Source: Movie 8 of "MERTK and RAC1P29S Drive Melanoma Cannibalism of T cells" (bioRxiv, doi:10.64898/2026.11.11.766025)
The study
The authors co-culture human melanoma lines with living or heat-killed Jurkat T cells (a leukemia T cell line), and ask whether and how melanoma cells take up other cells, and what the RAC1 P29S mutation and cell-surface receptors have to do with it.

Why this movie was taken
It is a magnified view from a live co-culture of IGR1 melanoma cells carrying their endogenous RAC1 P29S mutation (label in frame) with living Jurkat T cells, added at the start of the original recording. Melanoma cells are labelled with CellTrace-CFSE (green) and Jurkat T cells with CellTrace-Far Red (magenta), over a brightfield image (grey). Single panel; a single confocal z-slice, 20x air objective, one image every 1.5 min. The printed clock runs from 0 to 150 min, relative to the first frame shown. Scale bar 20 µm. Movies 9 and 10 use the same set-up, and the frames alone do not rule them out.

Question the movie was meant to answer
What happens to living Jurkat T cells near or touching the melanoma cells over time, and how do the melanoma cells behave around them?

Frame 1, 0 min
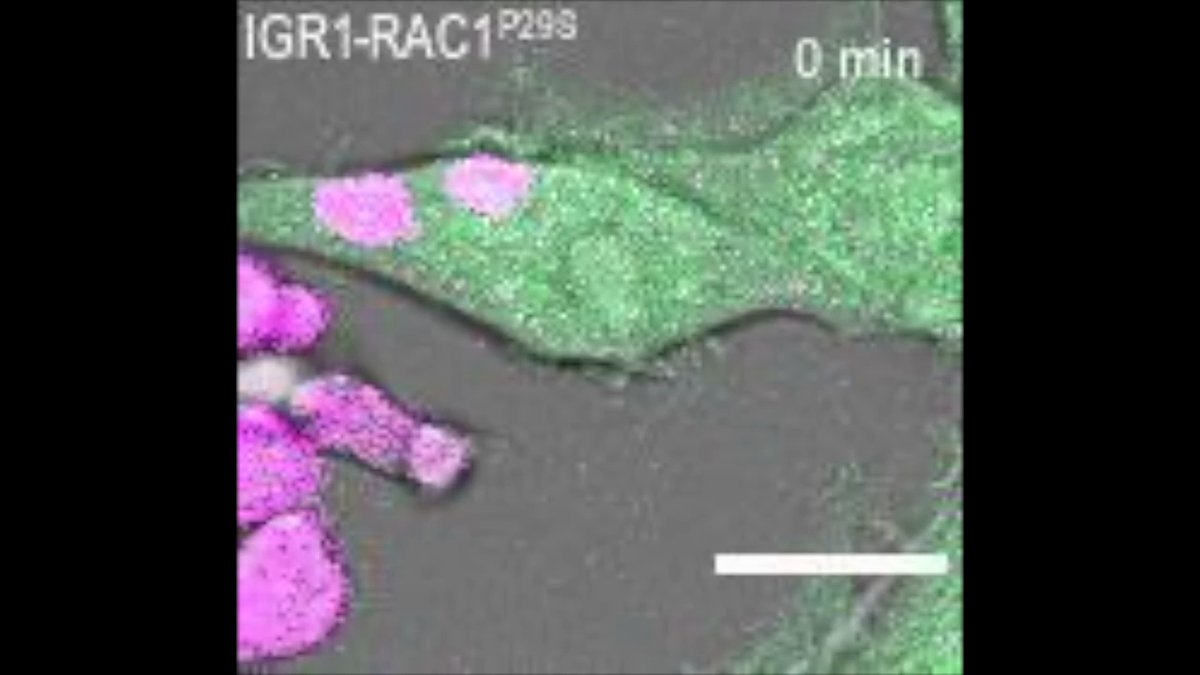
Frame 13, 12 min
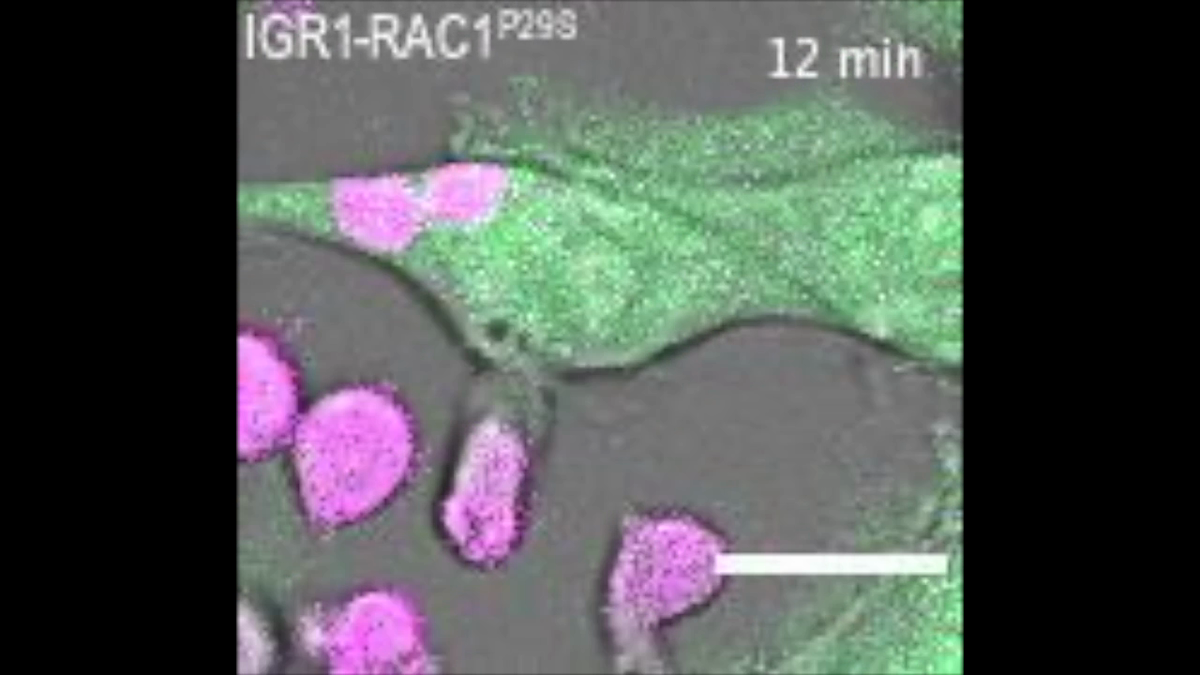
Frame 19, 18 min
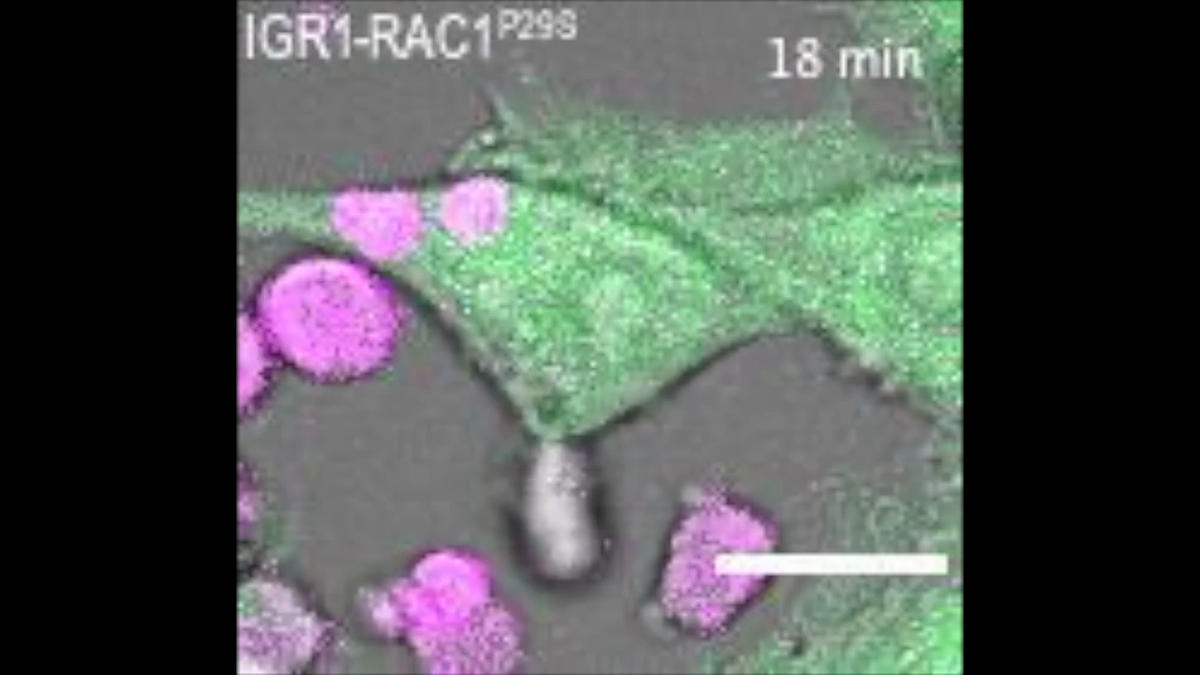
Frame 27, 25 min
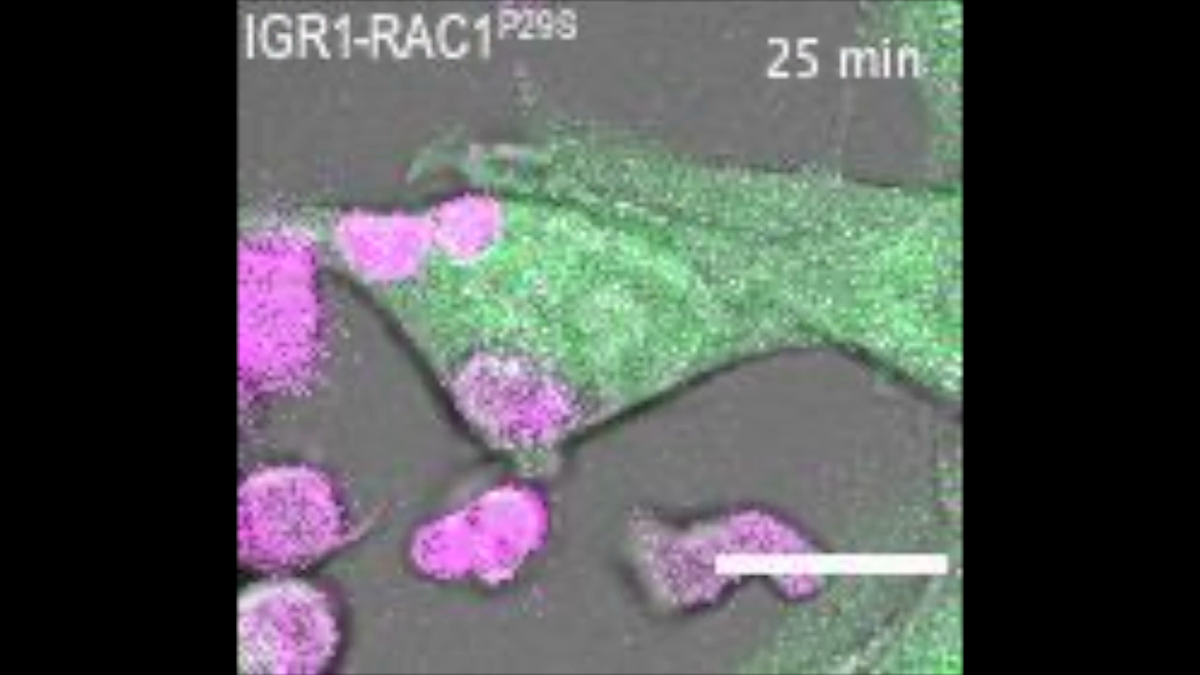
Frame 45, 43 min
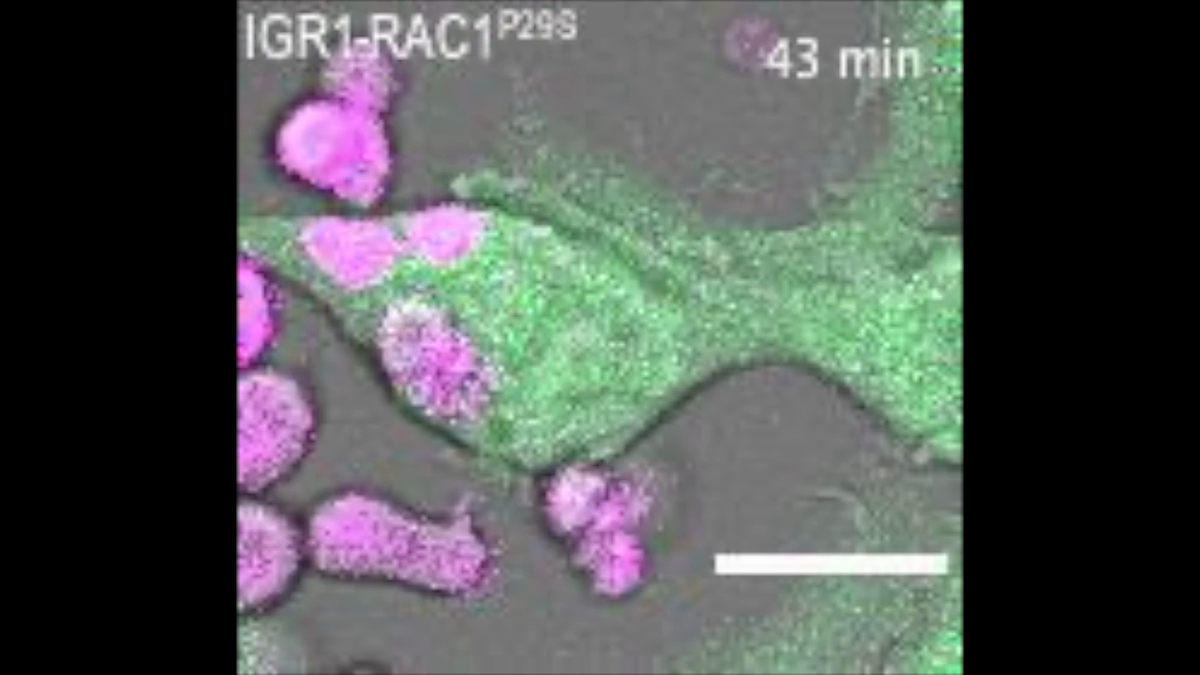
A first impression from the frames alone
Melanoma cell reaches out, tethers a motile-looking T cell and draws it in through a phagocytic-style cup. Seen: a thin CFSE-positive sheet spans to a T cell that was changing shape and moving (9-12 min). The margin advances into a straight-sided point on it (18 min), flaps rise on both sides (19 min), and a rounded body sits inside the tip with a blurred lobe outside (21 min). A Far Red body then lies in the tip with little CFSE at its position (22-25 min). Known: paired flaps and fast extension are features of RAC1-Arp2/3 cups in professional phagocytes. Inference: a tumour cell may use a tether, pull and cup sequence on a T cell that is probably alive. Self-invasion by the T cell (entosis or emperipolesis) is the main rival reading, and the sheet could be membrane drawn out by the retreating T cell.

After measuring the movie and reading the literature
Melanoma cell reaches for and swallows a T cell
In one event, a melanoma cell carrying the RAC1 P29S mutation puts a thin sheet onto a T cell, moves its edge up to it, cups it and takes it in within about 15 minutes, which is the event the source paper itself shows in Fig. 2G.

A melanoma cell carrying RAC1 P29S takes in a T cell between about 6 and 24 minutes of this movie, and the steps the first reader described are there, in one event. The T cell first lies against the cell's lower edge with a ruffle over it. One image later it sits about 8 um away, joined by a straight-sided green sheet whose signal is above background at 9 and 10.5 min. The melanoma edge grows to a point on the T cell, flaps rise on both sides at 19.5 min, a waisted body sits half in the tip at 21 min, and a Far Red body occupies a green-depleted pocket by 22.5-24 min. The pocket is then followed deeper into the cell.

"Tethers and draws it in" needs a correction. From 9 to 18 min the T cell hardly moves while the melanoma edge advances about 6 um. The inward step, about 7 um, comes only at the end, in about 3 min. Most of the approach is reaching. The first sheet could still have been stretched by the departing T cell, since both appear in the same interval. Against that, the same cell later holds out a green finger with no T cell attached.

Two results limit the claim. Of three uptakes looked at in this movie, only this one shows the sequence, and the later finger touches a T cell without taking it in by the end.

Protrusion-driven phagocytosis is the best reading (about 70%). A melanoma ring closes over a heat-killed T cell in Movie 5 in about 6 min. Enclosed bodies appear in 13 of 15 sampled frames of the mutant field and 1 of 15 of the wild-type field, and the paper's plots agree, although the two genotypes overlap early. T cell self-invasion is not excluded: the paper's inhibitor tests used heat-killed targets. Viability, actin, pulling force and full closure are untested here.

The paper already reports this. Fig. 2G prints the same event, with the green sheet, the Movie 8 legend calls it engulfment of a whole living T cell, and the Discussion names "reaching phagocytosis". The nearest independent papers I opened show lamellar sheets and cups in senescent tumour cells (PMC9632905) and Rac-driven eating of living cells (PMC13079925). Only the split into a long reach and a short inward step was not found in the passages read, and it rests on one event. The interest as a new finding is low.

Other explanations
1. T cell pushes itself in (entosis or emperipolesis), about 12%. For: waisted shape at 21 min; neighbouring T cells move and change shape. Against: flaps rise from the melanoma side; a dead target is wrapped in Movie 5. Decisive test not available.
2. First sheet is membrane drawn out by a departing T cell, about 30% for the sheet only; compatible with a later cup. For: the T cell moves about 10 um in the same step, and the strip has its width. Against: a similar finger forms with no T cell attached; margin keeps advancing from 9 to 18 min.
3. T cell only over or under the edge, about 10%. For: single slice, defocus at 13-21 min. Against: CFSE falls at the body, and the pocket is carried inward.
4. Partial bite with an outer lobe left behind, about 15%, an overlapping question (how much, not by what means). For: outer lobe at 21 min, pale arc outside at 22.5 min, smaller area afterwards; Movie 9 shows fragment uptake. Against: area is confounded by the optical section, and the Far Red cluster outside at 24-27 min is probably a separate cluster that was lower in the field until 21 min (identity inferred).

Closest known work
Nearest: the source preprint 10.64898/2026.11.11.766025 (opened): same event, same conclusion. Left as new: only the timing, a long reach and a short inward step, in 1 event.
PMC9632905 (opened): senescent breast cancer cells engulf neighbours with F-actin-rich lamellar sheets and a cup; same kind of process, other eater and prey.
PMC13079925 (opened): hyperactive Rac makes fly border cells take lethal bites from living cells, and recounts earlier work in which macrophages eat activated T cells (Mishra 2023, not opened); same Rac logic, other eater.
PMC8325834 (opened): non-professional hosts, including a melanoma line, take up leukocytes, with ring structures; cites Lugini 2006 on live-lymphocyte cannibalism by metastatic melanoma (not opened).
PMC10453162 (abstract in search only): melanoma lines engulf cells. PMC3824662 (abstract in search only): immune killer cells inside tumour cells, the invasion rival.

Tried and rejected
Automatic tip tracking by green threshold jumped by tens of pixels, so positions were read from gridded crops. Area loss as proof of a partial bite: rejected, biased by optical section and green overlap. Outer Far Red cluster at 24-27 min as the leftover half of the T cell: judged unlikely. Fate tracking failed after about 57 min. Search for a second reach-then-cup in the same movie: not found in the two other uptakes, and one finger-T cell contact gave no uptake. P29S versus WT enclosed-body count: one field each, different T cell density and green area, so not a rate.

